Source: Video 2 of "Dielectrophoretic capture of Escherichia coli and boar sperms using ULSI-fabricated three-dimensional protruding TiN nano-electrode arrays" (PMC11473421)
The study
The authors test a CMOS-made chip carrying arrays of protruding titanium nitride nano-electrodes (about 200 nm wide) and ask how an alternating electric field acts on live bacteria and boar sperm.

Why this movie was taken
It shows live E. coli (DH5α) in deionized water on the chip under a coverslip. The title card reads 3 MHz, 20 Vpp, "Turn on"; the last frame is labelled "Off". The text citing Movies S1 and S2 gives 9 Vpp, so the exact experiment is unsure. The chip repeats hexagonal unit blocks, each with inner and outer electrode rings, 10 µm apart for bacteria; voltage is applied between the rings. No fluorescent marker is mentioned. Single microscope view, scale bar 20 µm. Frame interval and playback speed are not stated.

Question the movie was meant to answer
Does the position or movement of the bacteria relative to the electrodes depend on whether the field is on or off, and if so how?

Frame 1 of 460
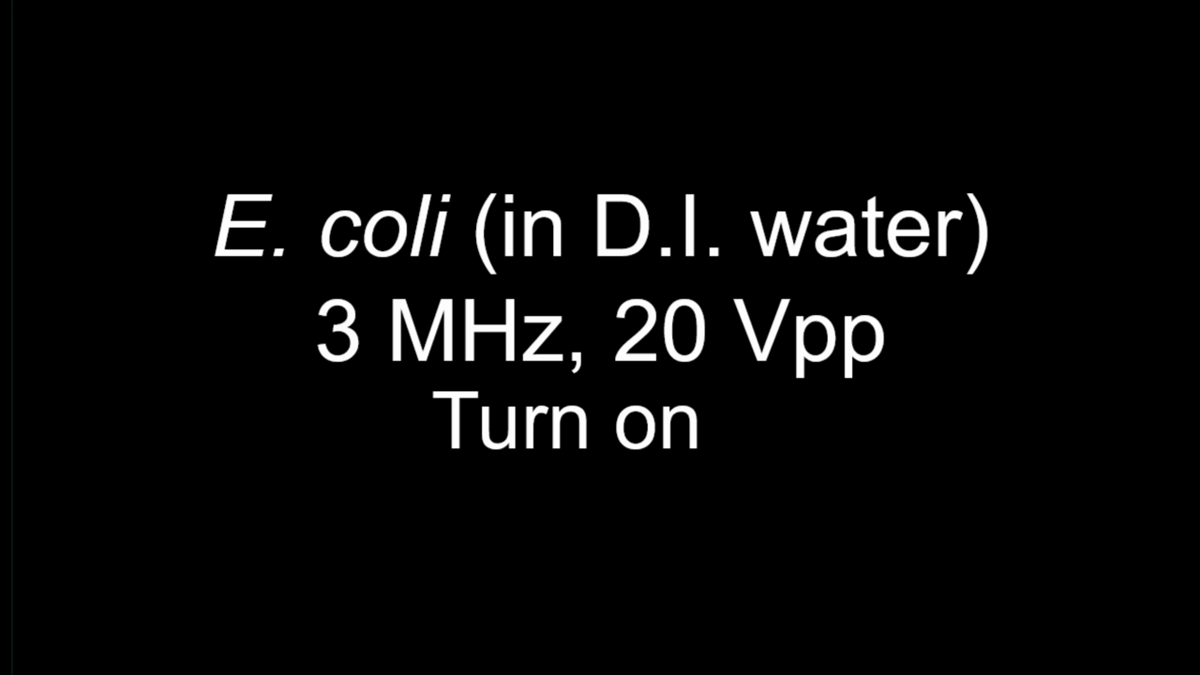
The system is a suspension of live *E. coli* DH5α, rods normally about 1 µm wide and a few µm long. Each has a conductive, ion-rich cytoplasm inside a thin insulating inner membrane, surrounded by a peptidoglycan wall and an outer membrane. In deionized water the wall must resist strong osmotic swelling, and the surrounding medium conducts poorly. Without a field, such cells drift and jiggle by Brownian motion, and swim only if they carry working flagella, which varies among laboratory K-12 stocks.

The experiment asks whether a field between the inner and outer electrode rings overrides that wandering. At 3 MHz the field reverses too fast for net electrophoresis of the negatively charged surface. It should, however, couple capacitively across the membrane and polarize the cytoplasm. Because the cytoplasm conducts better than the water, the expected force is positive dielectrophoresis, pulling cells toward the strongest field near the electrode tips, perhaps with the rods aligning along field lines. Electro-osmosis usually needs frequencies below a few kHz [PMC6175930], so it is an unlikely rival here; heating-driven flow could still carry cells, so directed motion alone would not prove dielectrophoresis.

This frame is only a title card announcing 3 MHz, 20 Vpp and "Turn on"; no bacteria are visible, so their starting positions and motility remain unknown.

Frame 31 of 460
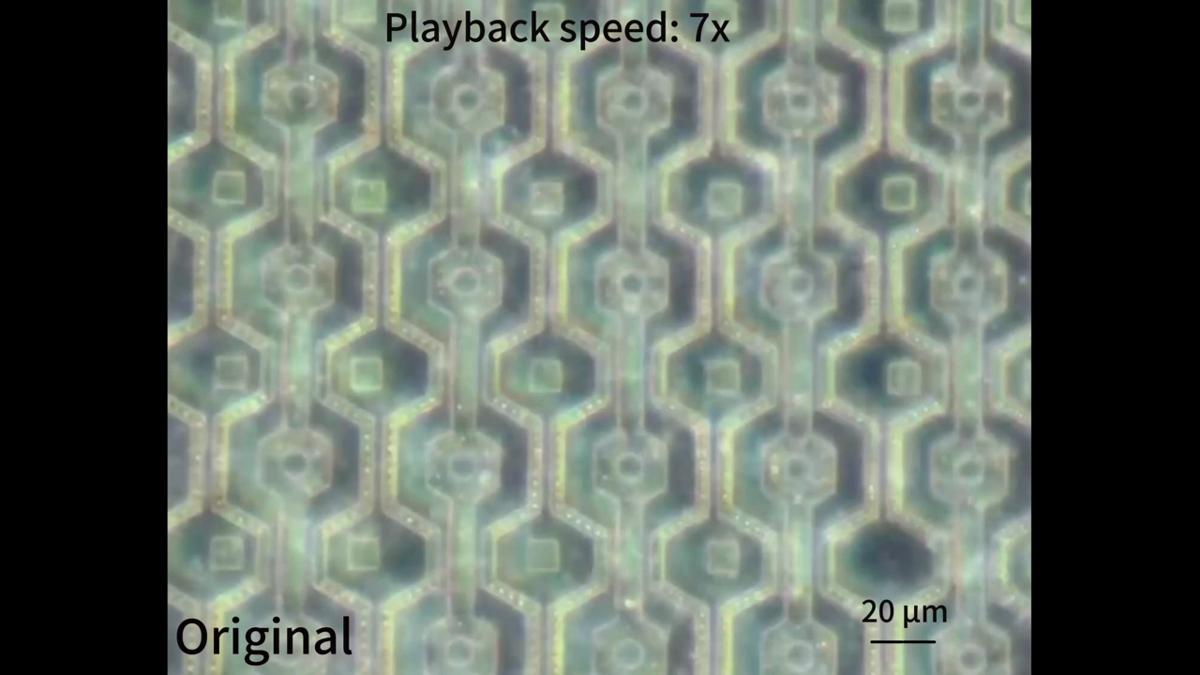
The bacteria show no clear gathering at the electrodes yet, so this first view of the chip serves as a starting point. Regular rows of fine bright points follow the outer hexagonal tracks; their even spacing suggests the nano-electrode tips themselves rather than cells. A few irregular specks near the inner hexagons and in the gaps could be *E. coli*, but at this scale a rod spans only a few pixels, and cells above the focal plane would blur into the haze. One still cannot show whether any cell swims, drifts or is stuck.

The playback label, 7x, matters for judging forces. A rod this size diffuses at roughly 0.3–0.4 µm²/s, so Brownian motion would need minutes of real time to cross a 10 µm gap, in no preferred direction. Faster movement converging on the rings would point to a field-driven force or flow. "Original" may mean unprocessed footage; it does not say whether the field is already on.

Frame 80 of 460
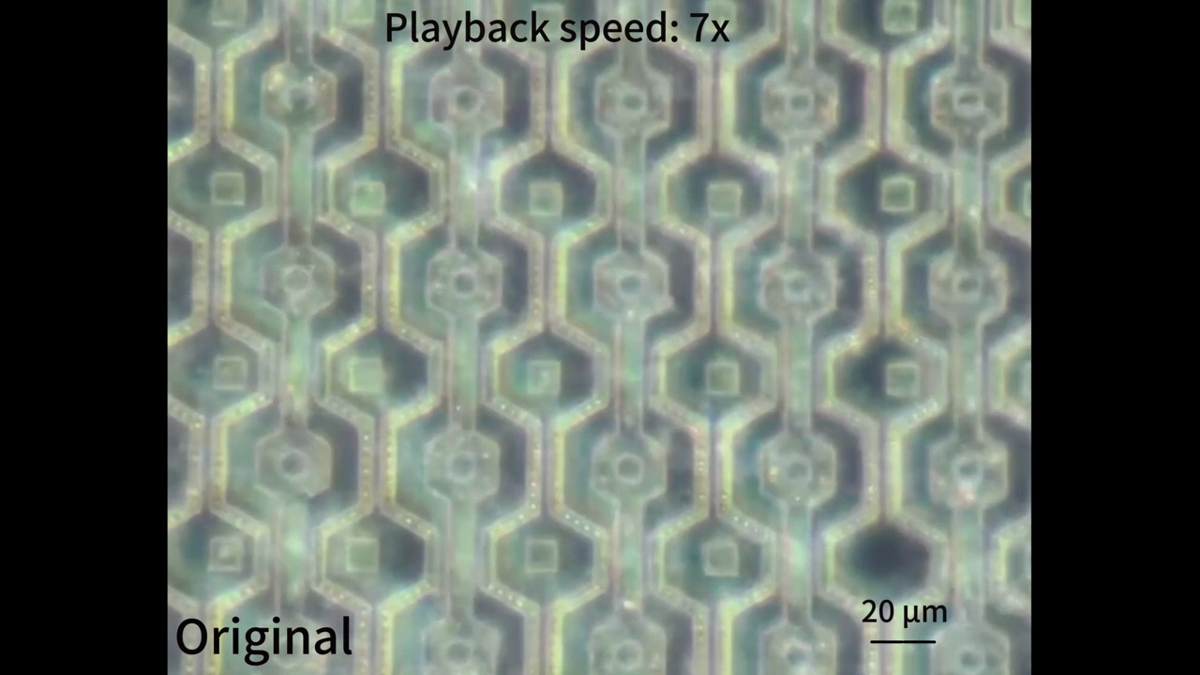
The bacteria are wandering freely over the whole chip, with no collective response to a field. Pale patches shimmer over the inner hexagons and connecting strips, and almost as strongly over the dark spaces around the central squares, which lie outside the outer rings. The patches lose their pattern within about 1–2 s of real time, at an assumed 30 frames per second, and show no shared displacement, as expected of cells jiggling, turning and passing through focus rather than being carried by flow.

The haze over the dark spaces keeps the same brightness to within 1% from the start to the end of this interval, and motion there stays as lively as before. Weak-field water has therefore not been emptied, which is what positive dielectrophoresis should do. The regular points on the outer tracks stay put under the moving haze, as bare electrode tips would.

Over this interval, about 11 s, Brownian motion would carry a free rod only about 3 µm along any axis. This even, restless scatter is the reference against which a field response should be judged.

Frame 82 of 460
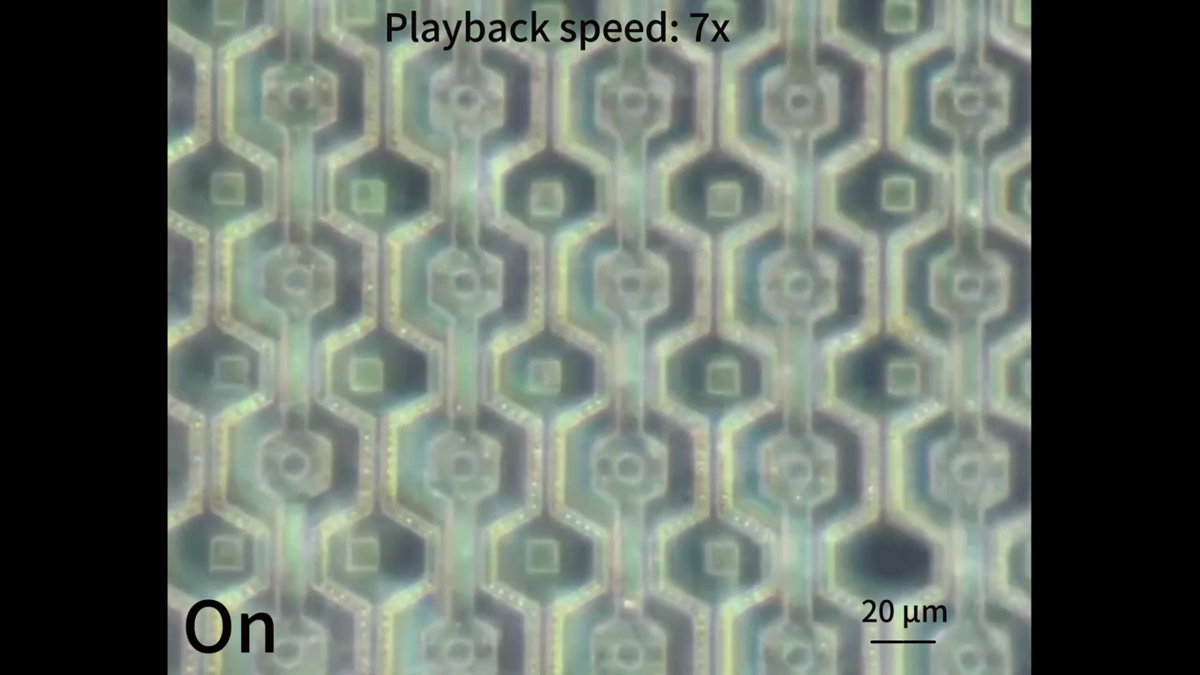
The bacteria have begun to respond as the label changes to on: the pale haze over the dark spaces around the central squares drops by about 7% between these two views, and the haze over the inner hexagons thins as well. Those spaces lie outside the outer rings, where the field should be weak, so losing cells there is what positive dielectrophoresis predicts. They had held a steady brightness throughout the "Original" footage, so this is not a continuation of slow settling.

Charge should build up across the cell membrane and at the cell–water boundary within about a microsecond, whereas viscous drag makes moving a rod much slower. The speed of this first step cannot be read from the movie. The change is as large as that normally seen between views tens of frames apart, and the view between looks partly like a mix of its neighbours, so some real time may have been cut out at the switch.

"Original" now reads as the field-off baseline. No single rod is seen moving to an electrode.

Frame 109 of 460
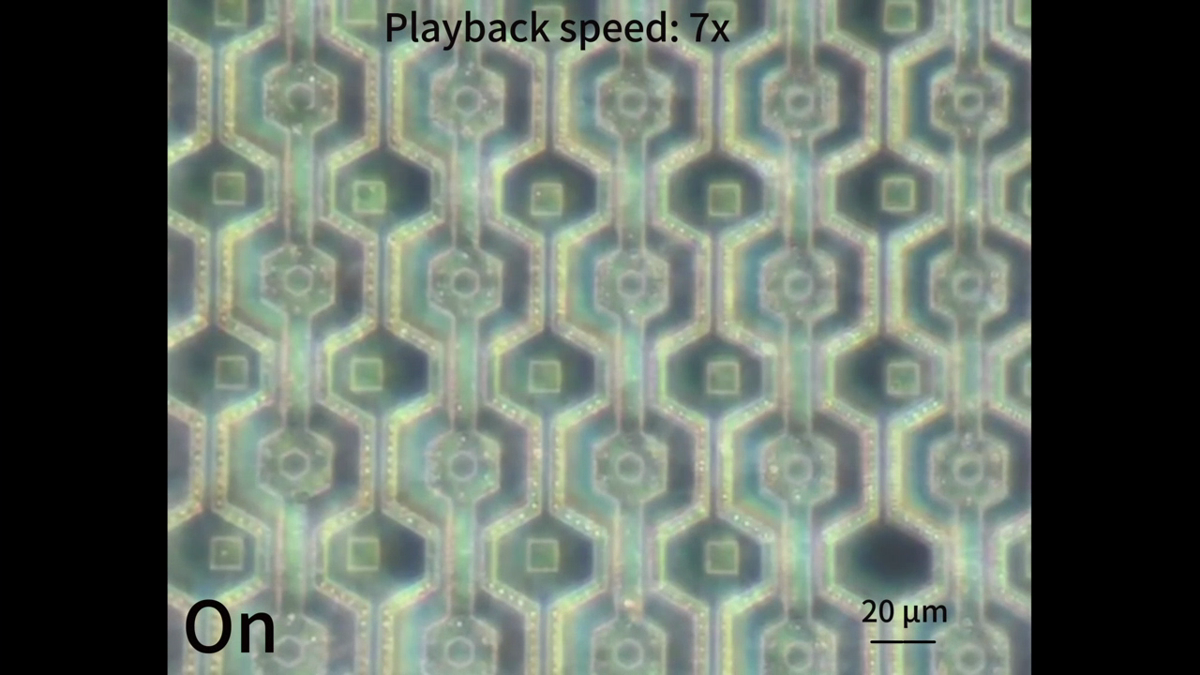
The bacteria have largely stopped wandering under the field. The shimmer of pale patches drops at once to roughly a third of its earlier level over the inner hexagons and connecting strips, and stays low. Fine points sharpen progressively along both rings over about 6 s of real time, if playback is 30 frames per second, while the dark spaces around the central squares lose a little more haze.

Polarized cells drawn out of the water and held at the strong-field tips would explain all three: less haze, less motion and clearer electrodes. A change of focus could sharpen the chip but would not still the cells. Diffusion would carry a free rod only about 2 µm along any axis in this time, so the loss of motion is not settling.

Most of the sharpening points were already faintly present in the same places before the field, so they are mainly electrode tips being uncovered as the overlying cells leave. Some may be held cells, but no single rod can be followed onto a ring. Cells pushed up and out of focus would also clear the view, and only their behaviour when the field stops can separate the two.

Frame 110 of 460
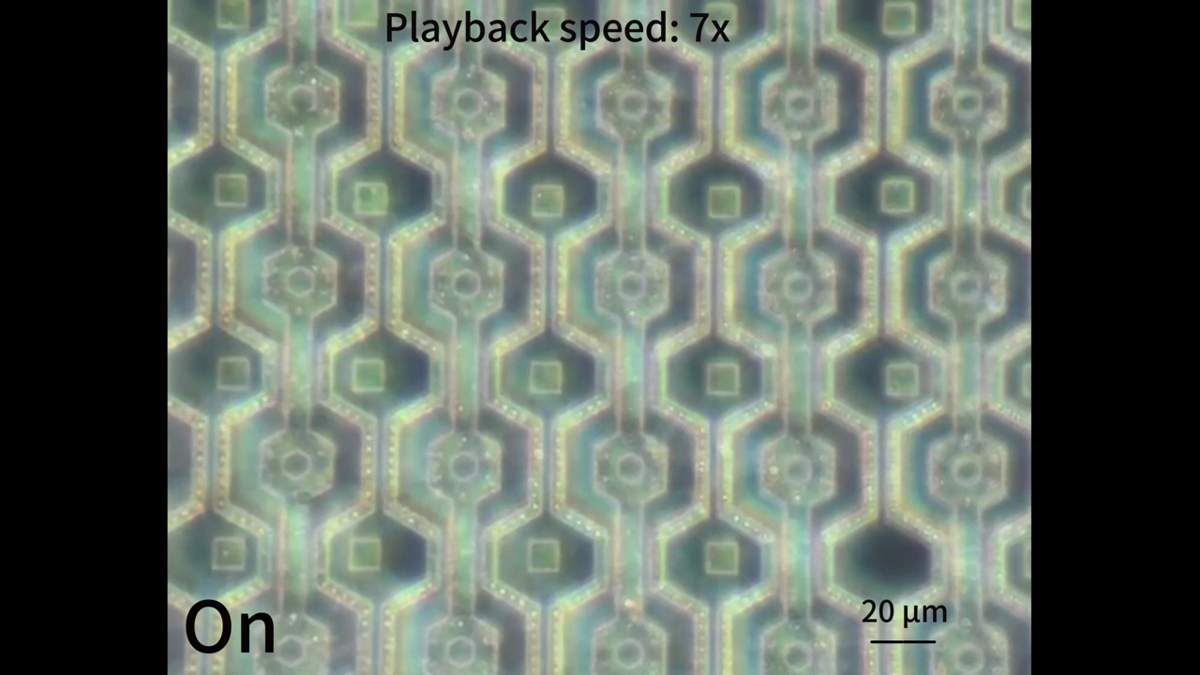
The bacteria remain still in this single-frame step, about a quarter of a second of real time if playback is 30 frames per second. The bright points around the inner hexagons and along the outer tracks keep the same places relative to the electrodes, and the haze over the gaps is unchanged. The chip image itself shifts unevenly, by up to about 0.9 µm, and the points go with it, so this is not cell migration.

Once that distortion is discounted, the view changes only about half as much as it did in an ordinary single step before the field. Then, a quarter of a second was enough for the haze to flicker visibly; now it is not. The quieting therefore persists. Points that stay in register with the chip could still be electrode tips, cells stuck to the surface or cells held by dielectrophoresis.

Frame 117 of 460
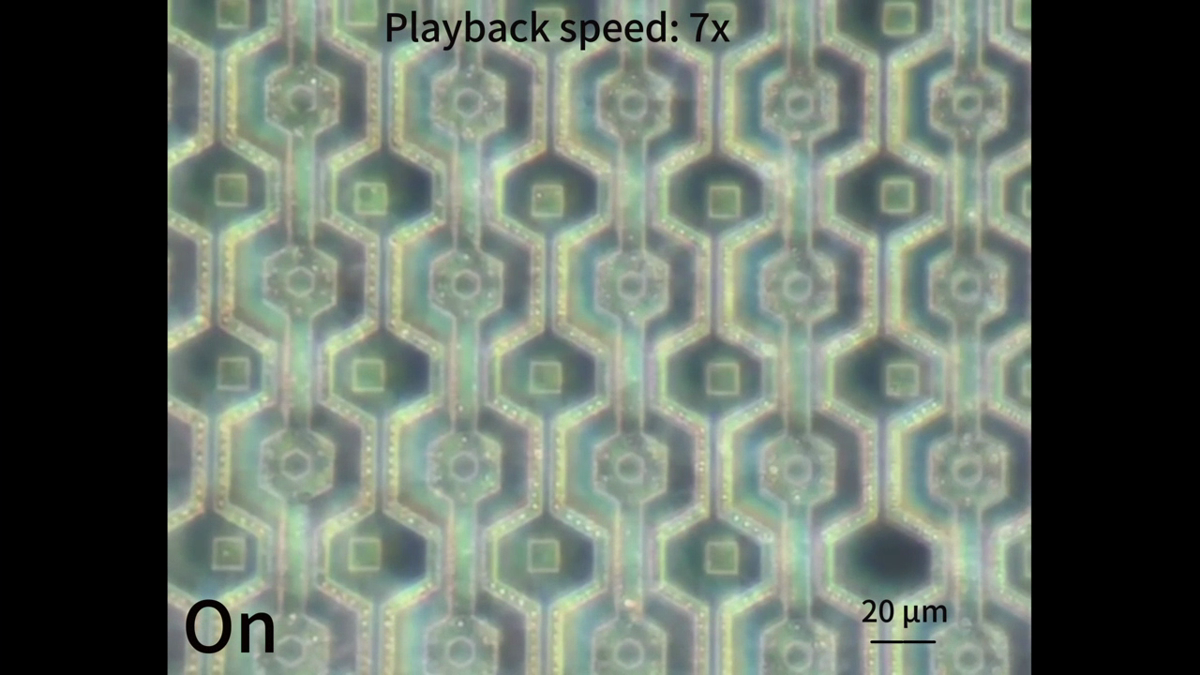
The bacteria stay quiet under the field over these seven frames, roughly 1.6 s of real time if playback is 30 frames per second. The bright points around the inner hexagons and along the outer tracks keep their places, and the haze over gaps and connecting strips hardly changes. Before the field, the patches lost most of their pattern in that time, so this calm is a real change in the suspension and not just a short look.

A free rod would typically diffuse about 1 µm along any axis, so few freely wandering cells can remain in the visible layer. They are probably held at or near the electrodes, though the persistent points themselves could be electrode tips or stuck cells.

If the field is trapping cells, those nearest the tips may already have been caught, with later arrivals limited by slow transport from more distant water where the pull is weak. That remains a guess, since no rod is seen travelling to a ring.

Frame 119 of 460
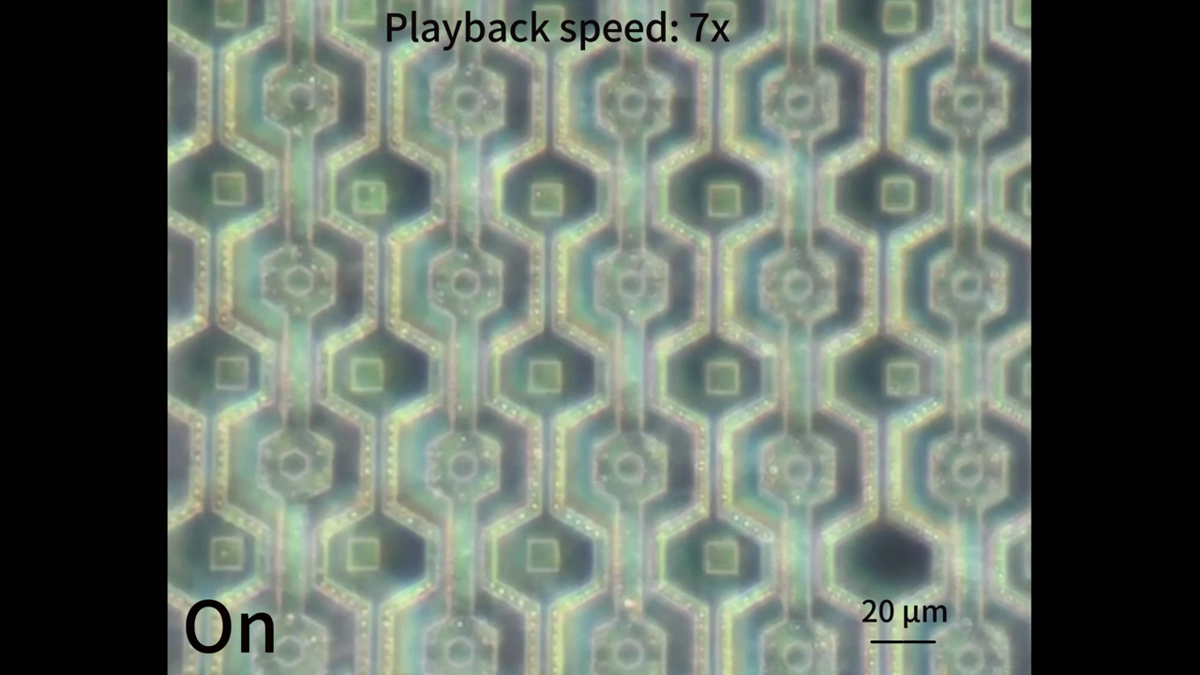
The bacteria show no visible capture, release or travel in these two frames, about half a second of real time if playback is 30 frames per second. The points around the inner hexagons and along the outer tracks stay in place relative to the electrodes. The chip image shifts unevenly by up to about 0.8 µm, and the points go with it, so this is image distortion rather than cells being pulled.

A free rod would diffuse only about 0.6 µm along any axis in this time, less than that distortion, so this step says little about single cells. No pale patches return over the dark spaces around the central squares, though, so nothing suggests the held state has broken. Slow arrival of further cells from the weak-field water remains possible.

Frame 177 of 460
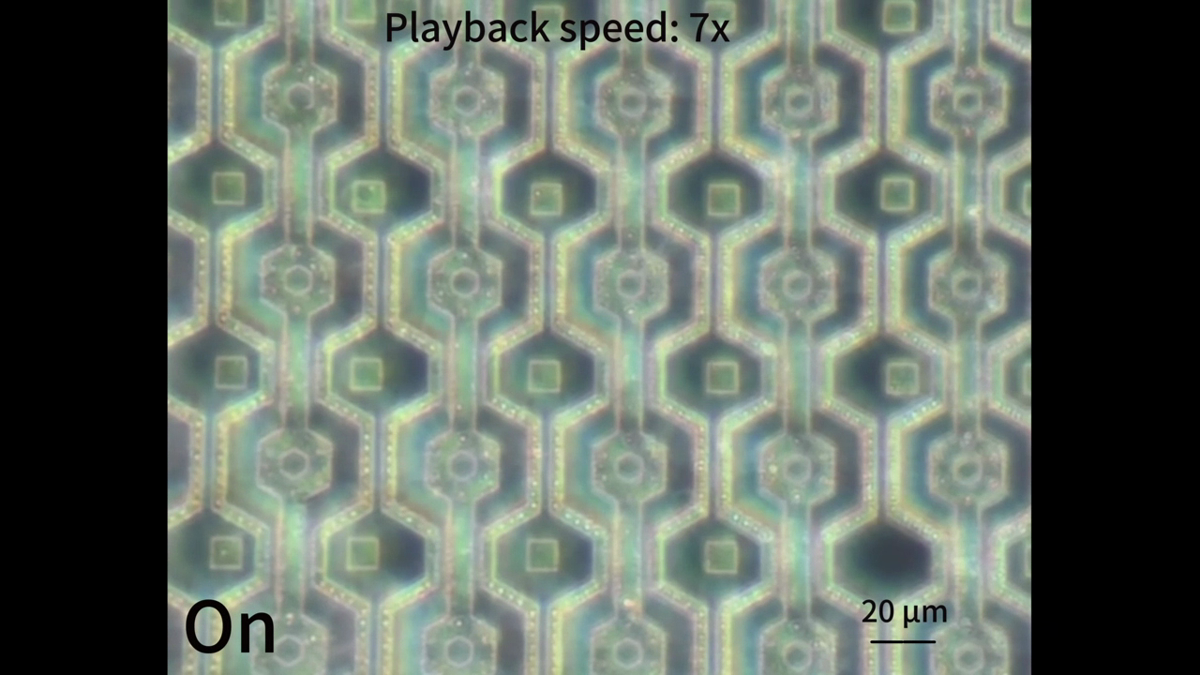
The bacteria are in a sustained quiet state under the field. Over these 58 frames, about 13.5 s of real time if playback is 30 frames per second, motion over the inner hexagons and strips stays at roughly a quarter of its level before the field. A free rod would typically diffuse about 3 µm along any axis in that time, and the pale patches seen earlier would have been replaced many times over; instead the points on both rings keep their places.

The dark spaces around the central squares stay clear and even darken very slightly, so cells are not leaking back into the weak-field water. That fits continuous holding, because thermal motion would otherwise refill them.

No point visibly grows into a clump or a chain of cells, so either few cells remain within reach of the pull or capture finished early. Nor do visible specks stream together, which gives weak evidence against strong heating-driven flow, since faint cells could be missed. Switching the field off remains the clearest test: trapped cells should wander away, while tips and stuck cells should stay.

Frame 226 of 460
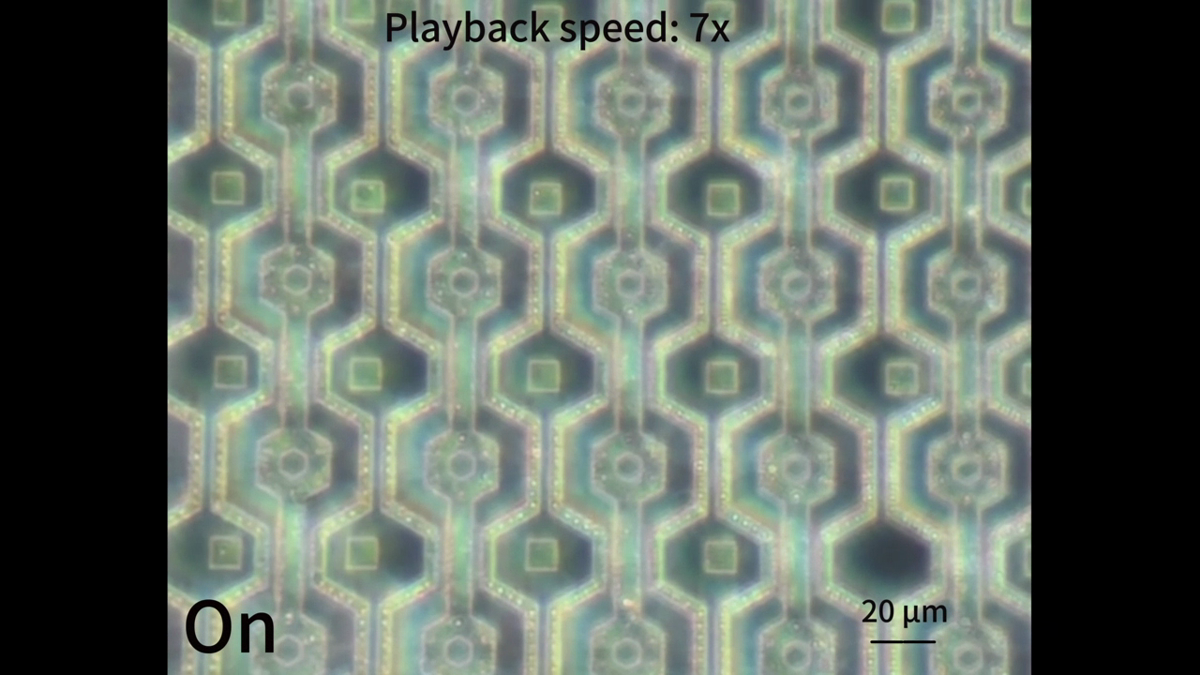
The bacteria remain held in the same quiet state over these 49 frames, about 11 s of real time if playback is 30 frames per second. The points around the inner hexagons and along the outer tracks keep their places, motion over the inner hexagons is about a fifth of its level before the field, and the dark spaces around the central squares stay clear.

The field has now been labelled on for roughly 34 s on the same assumption, long enough for a free rod to diffuse about 5 µm along any axis. The weak-field spaces should have begun to refill by diffusion if nothing opposed it; they have not, so whatever cleared them is still acting. No point has visibly grown, so few new cells seem to be arriving, or arrivals are too faint to see.

A few bright specks lying outside the regular rows also stay put, so they may be stuck cells or debris.

